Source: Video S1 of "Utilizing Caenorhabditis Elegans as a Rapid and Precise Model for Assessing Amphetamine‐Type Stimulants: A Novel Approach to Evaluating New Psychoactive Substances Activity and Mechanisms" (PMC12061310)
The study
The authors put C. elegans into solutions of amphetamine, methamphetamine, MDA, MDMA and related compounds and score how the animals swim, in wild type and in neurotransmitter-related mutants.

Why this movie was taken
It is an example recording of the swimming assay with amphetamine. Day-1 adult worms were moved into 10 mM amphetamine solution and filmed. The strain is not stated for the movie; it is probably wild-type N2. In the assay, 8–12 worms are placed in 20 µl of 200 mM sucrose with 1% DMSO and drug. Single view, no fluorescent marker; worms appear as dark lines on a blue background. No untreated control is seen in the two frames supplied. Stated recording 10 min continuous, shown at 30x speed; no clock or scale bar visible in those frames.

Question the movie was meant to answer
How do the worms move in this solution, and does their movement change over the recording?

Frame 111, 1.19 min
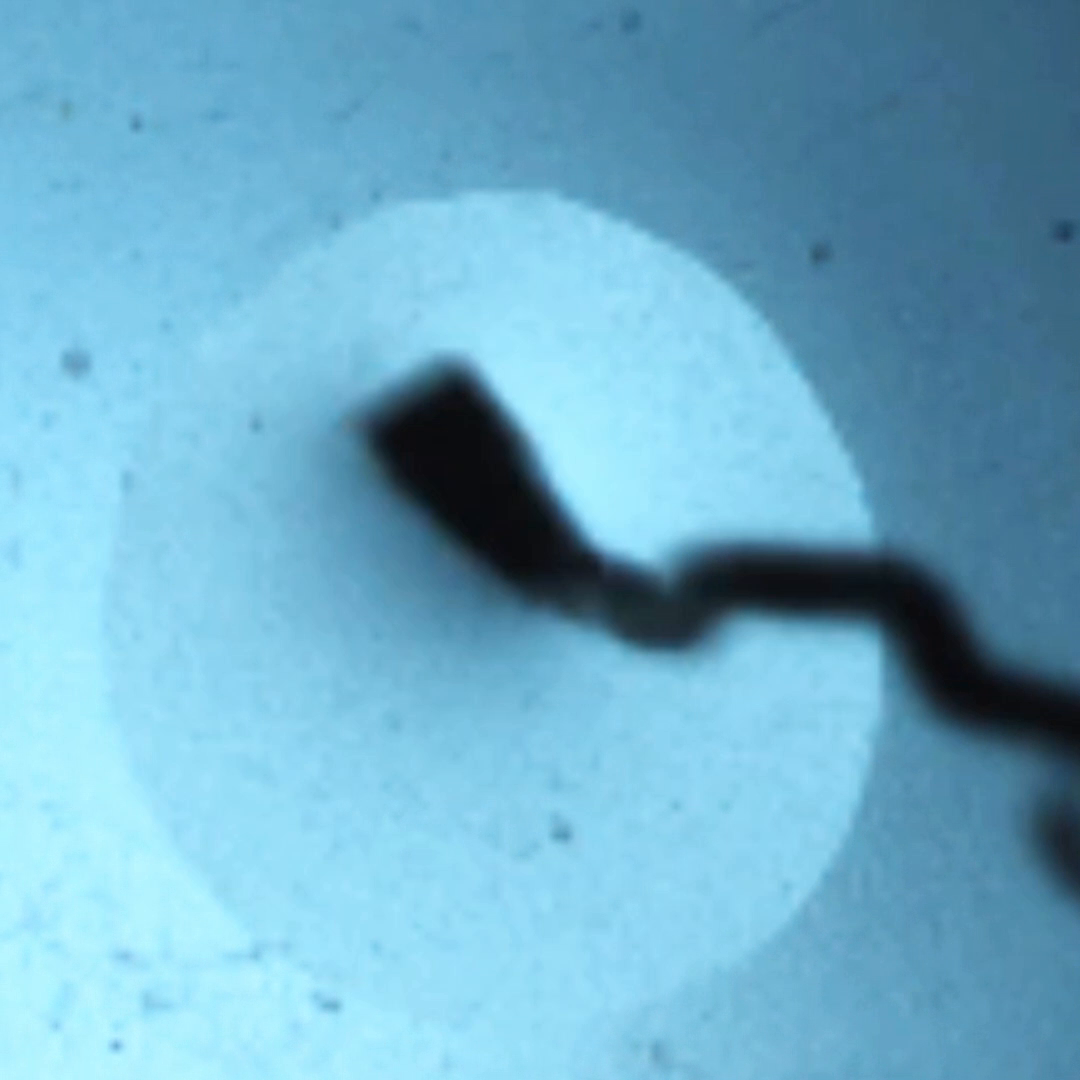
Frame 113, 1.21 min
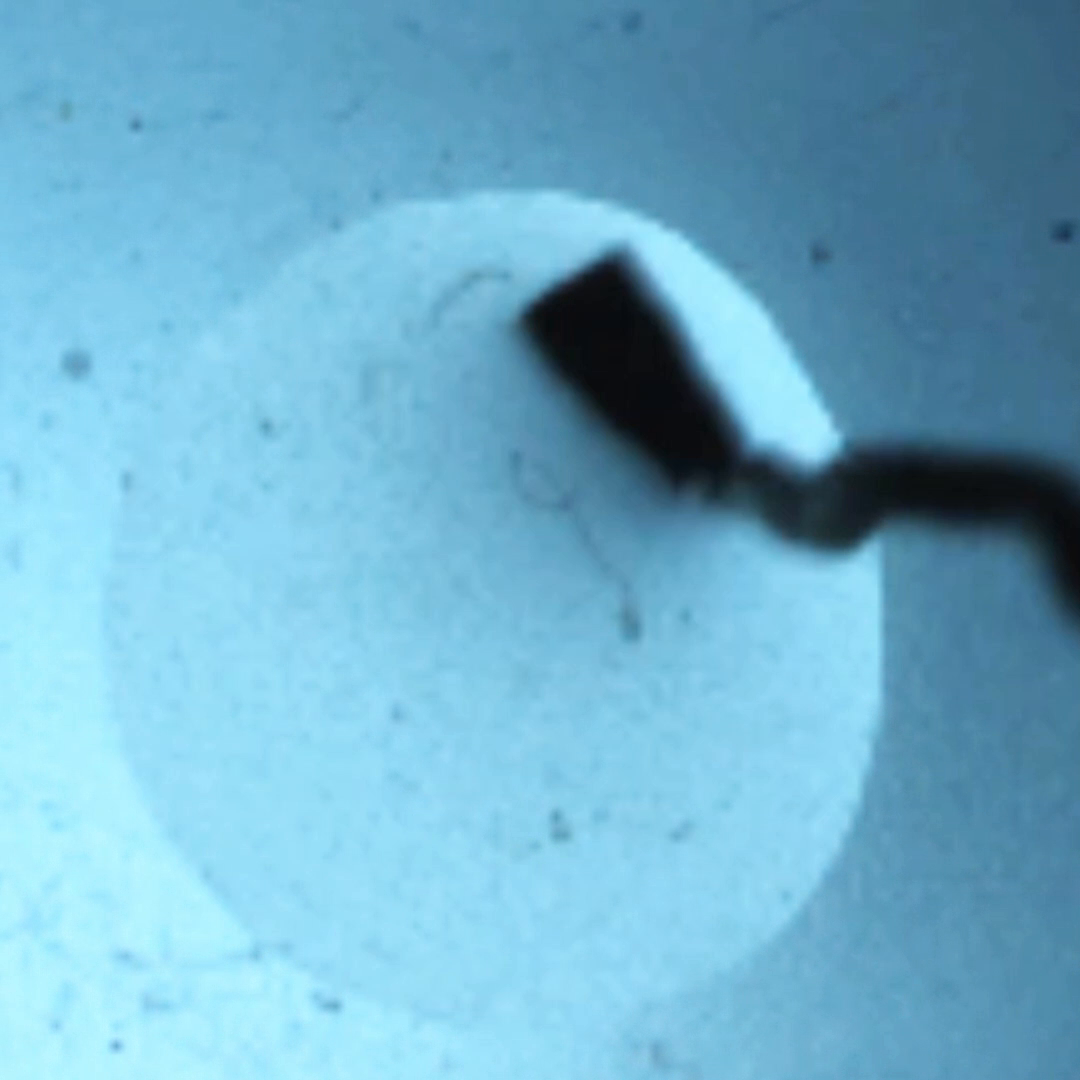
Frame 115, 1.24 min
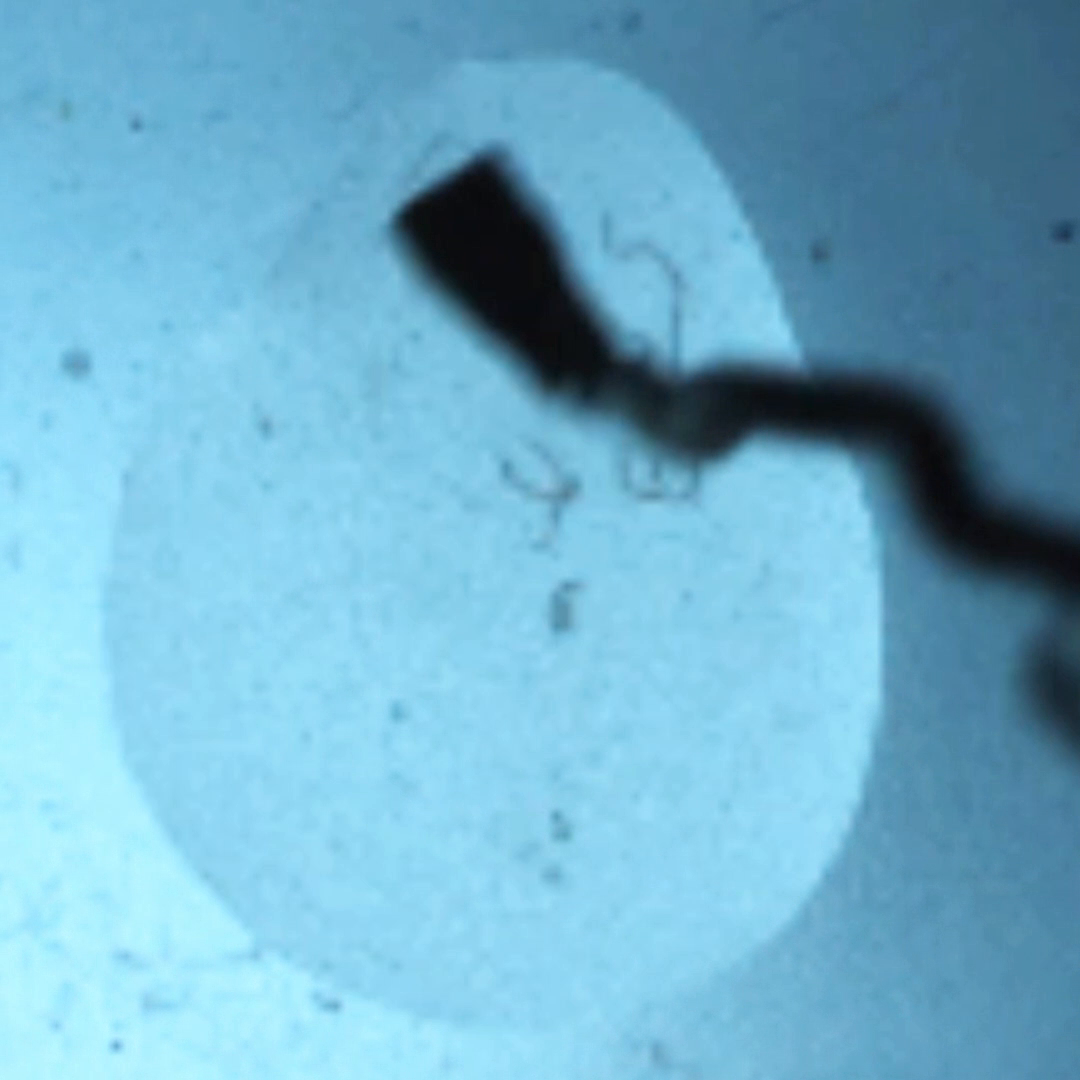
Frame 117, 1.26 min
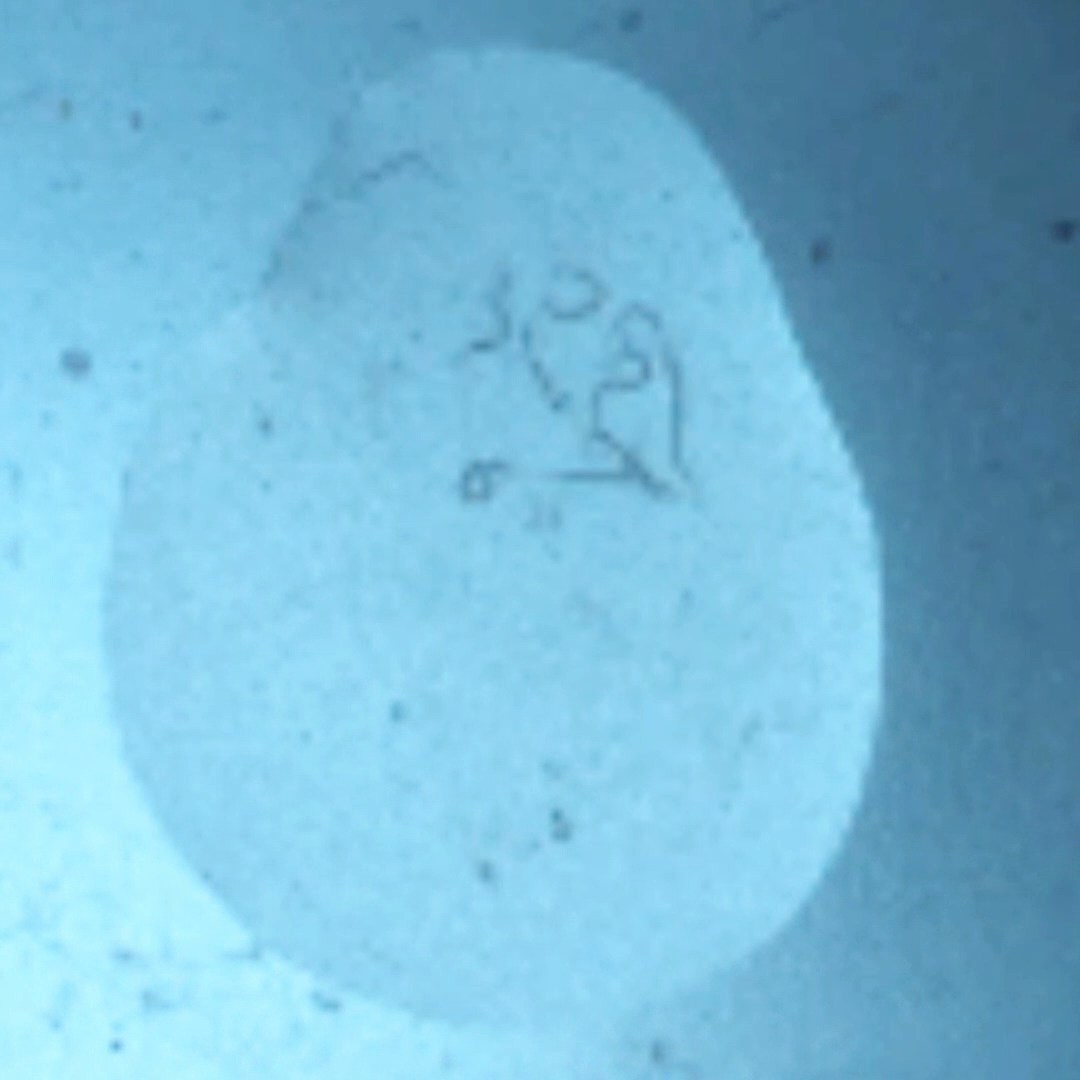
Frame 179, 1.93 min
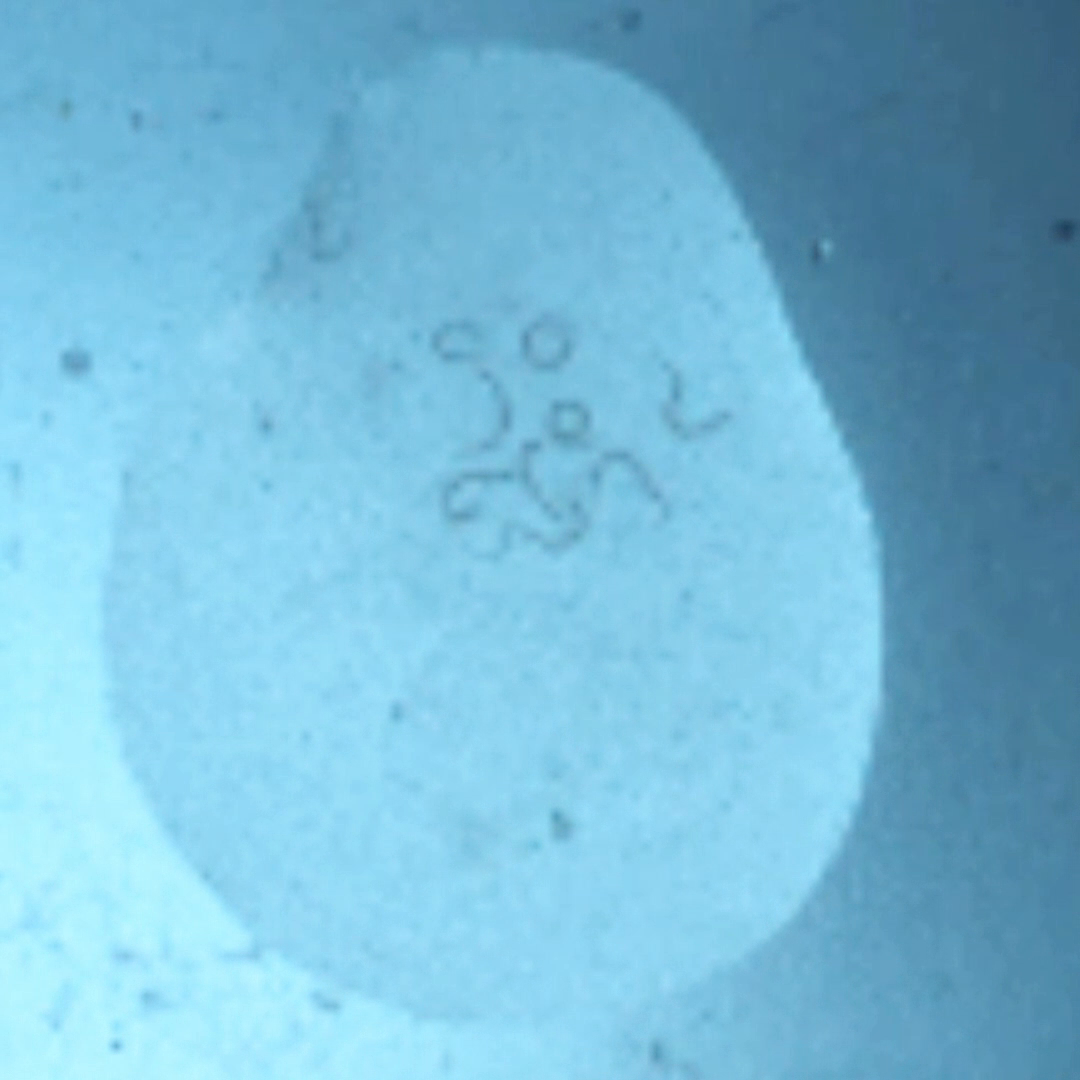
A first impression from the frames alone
Bending fails within tens of seconds, so the first coiling phase may be a sensory response and not yet systemic drug action. Seen: most worms change shape from view to view just after release, and by about 1.93 min several hold rings or hooks. Known: drugs cross the adult cuticle slowly, and amphetamine swimming paralysis in earlier work took minutes, although a 10 mM dose would shorten this. Inference: two processes may be joined here. A fast one could start at ciliated sensory endings that touch the solution, for example noxious chemosensation driving tyramine-dependent deep escape bends. A slower one, the later unbending, would be amine action inside the body. This differs from the notes, which treat both phases as internal amine effects.

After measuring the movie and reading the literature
Some worms coil fast in amphetamine; cause untested
In strong amphetamine solution a few of about nine worms lock into coils within seconds to tens of seconds while others still move; the paper already reports impairment this fast and, for two related drugs, shows that amine genes set its onset, so speed alone is no evidence that the worms are only sensing the drug from outside.

The deciding tests - cilia, osm-9 and tdc-1 mutants, a pH-matched vehicle, full-rate film - cannot be run here, so the cause of the coils in this movie is untested. What follows is posture plus the paper's genetics.

Seen. About nine worms are visible. One is coiled at frame 117 and three by 121; about four hold rings or hooks by 179. Of five trackable worms, three keep their shape from about 117-125 onward and two are still changing after 165. That measure is weak alone: an empty patch correlated at 0.57-0.91. Better contrasts are the worm-free frame and a moving neighbour. Group motion loses about 73% of its excess within 20-30 frames and the remainder over roughly 110-200. The interval 117-179 is 40 or 62 s depending on the clock. So 'several coil early' stands; 'bending fails' in the whole group does not.

Other movies. Held early coils appear in two of three other swimming movies: about 7 of 12 worms in METH, about 4 of 12 in MDA with two clearly held. In MDMA about 4 of 10 ring briefly, then re-form. On amphetamine agar one worm curled at once, but only 2 of about 8 are rings at frame 599. No film is a control; the paper plots vehicle near 0% at one minute.

The first reader argued that such speed points to sensing rather than drug action inside. The paper's Fig 2 undercuts the timing premise: onset in seconds for methamphetamine and MDMA, delayed by loss of amine synthesis, loading and dopamine receptors, with enantiomer differences that irritation or alkalinity alone would not give. Limits are real: those data are not for amphetamine, the score is uncoordinated swimming rather than coiling, MDMA's very early onset is not matched by held coils on film, and dat-1 had no significant effect with methamphetamine. Egg-like dots within a minute in one movie hint at fast internal action, by eye only.

The sensory idea keeps some room: eat-4 loss doubles methamphetamine onset, lgc-55 slightly delays it, and brief MDMA coils would suit escape turns. Against it, eat-4 acts widely, glr-1 was not significant with methamphetamine, and drug-bearing agar rarely triggered quick coils. Free base without a mentioned buffer is an uncontrolled confound.

Nearest opened paper is the source itself; new here are only the posture counts. Tyramine work already shows fast and slow phases from one amine, and ethosuximide work shows how cilia mutants separate sensory action from entry. Supplementary plots S1, S2 and S9 could not be displayed. Verdict: partly confirmed observation, largely the paper's one-minute result; sensory-first reading unsupported, about 8%.

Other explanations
1. Cilia/ASH sensory escape as sole or main cause: about 8%; as a partial contributor not excluded. For: eat-4 delays onset (METH about 60 s versus 30 s), glr-1/glr-2 delay it for MDMA, lgc-55 mildly for both; tyramine receptors shape escape turns. Against: eat-4 acts widely; glr-1 is not significant and glr-2 is faster in METH; most worms placed on AMPH agar, where sensory endings also touch drug, did not coil quickly; escape turns are brief (established knowledge) while 3 of 5 coils persist. The transient S4 coils do fit brief turns, a point in its favour.
2. Alkaline free base (no buffer mentioned; near pH 11 is my inference): sole cause about 10%, aid to entry plausible. Against as sole cause: enantiomers of equal basicity differ, mutants differ at constant pH. For: no pH control exists.
3. Handling, sucrose or DMSO: about 5%. Against: vehicle about 0%. It cannot be dismissed for the single worm already coiled at frame 117.
4. Imaging artefact: about 3%. The splice is confined to frames 1-5; background raises the correlation values, but coils are plain by eye.
Remainder about 9% unassigned.

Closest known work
Nearest: PMC12061310 (source, opened). Same: impairment within 1 min in AMPH, onset in seconds and amine-dependent in METH and MDMA. Left as new: only posture counts (3 of 5 worms holding coils) and an untested sensory hypothesis.
PMC11050232 (opened): AMPH SWIP at 0.5 mM, counted each minute for 10 min, read as dopamine overflow, with a cited 50% reduction in cat-1; 20-fold lower dose.
PMC3614513 (opened): 30 mM tyramine stops heads (t50 77 s), then bodies (149 s); needs LGC-55 and SER-2. Two phases from one amine; agar, no coils compared.
PMC7252333 (opened): 10 mM serotonin paralysis scored over 5-20 min.
PMC2565500 (opened): cilia mutants resist ethosuximide toxicity yet keep its egg-laying effect; the same logic as the proposed test, other drug.
PMC13368920 (2026 review, passages): SWIP as dopamine excess; METH attracts worms.
Earlier AMPH SWIP work cited by the source (refs 19, 21) was not opened.

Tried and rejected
Patch correlation as stand-alone proof of holding: the empty control was 0.57-0.91 with background subtraction and also high before it. Automatic egg count: about 5-13 up to frame 29, 43-61 at 33-57, about 80 by 150, but specks and focus drive the early jump and scratches swamp the METH count. My earlier '3 of 3 swimming movies' was cut to 2 of 3 after counting S4, and the agar example was one selected worm, now set against the others. S3/S4 motion traces contain plate-shift spikes. Searches found no cilia/ASH test of amphetamine coiling, open-access titles and abstracts only.

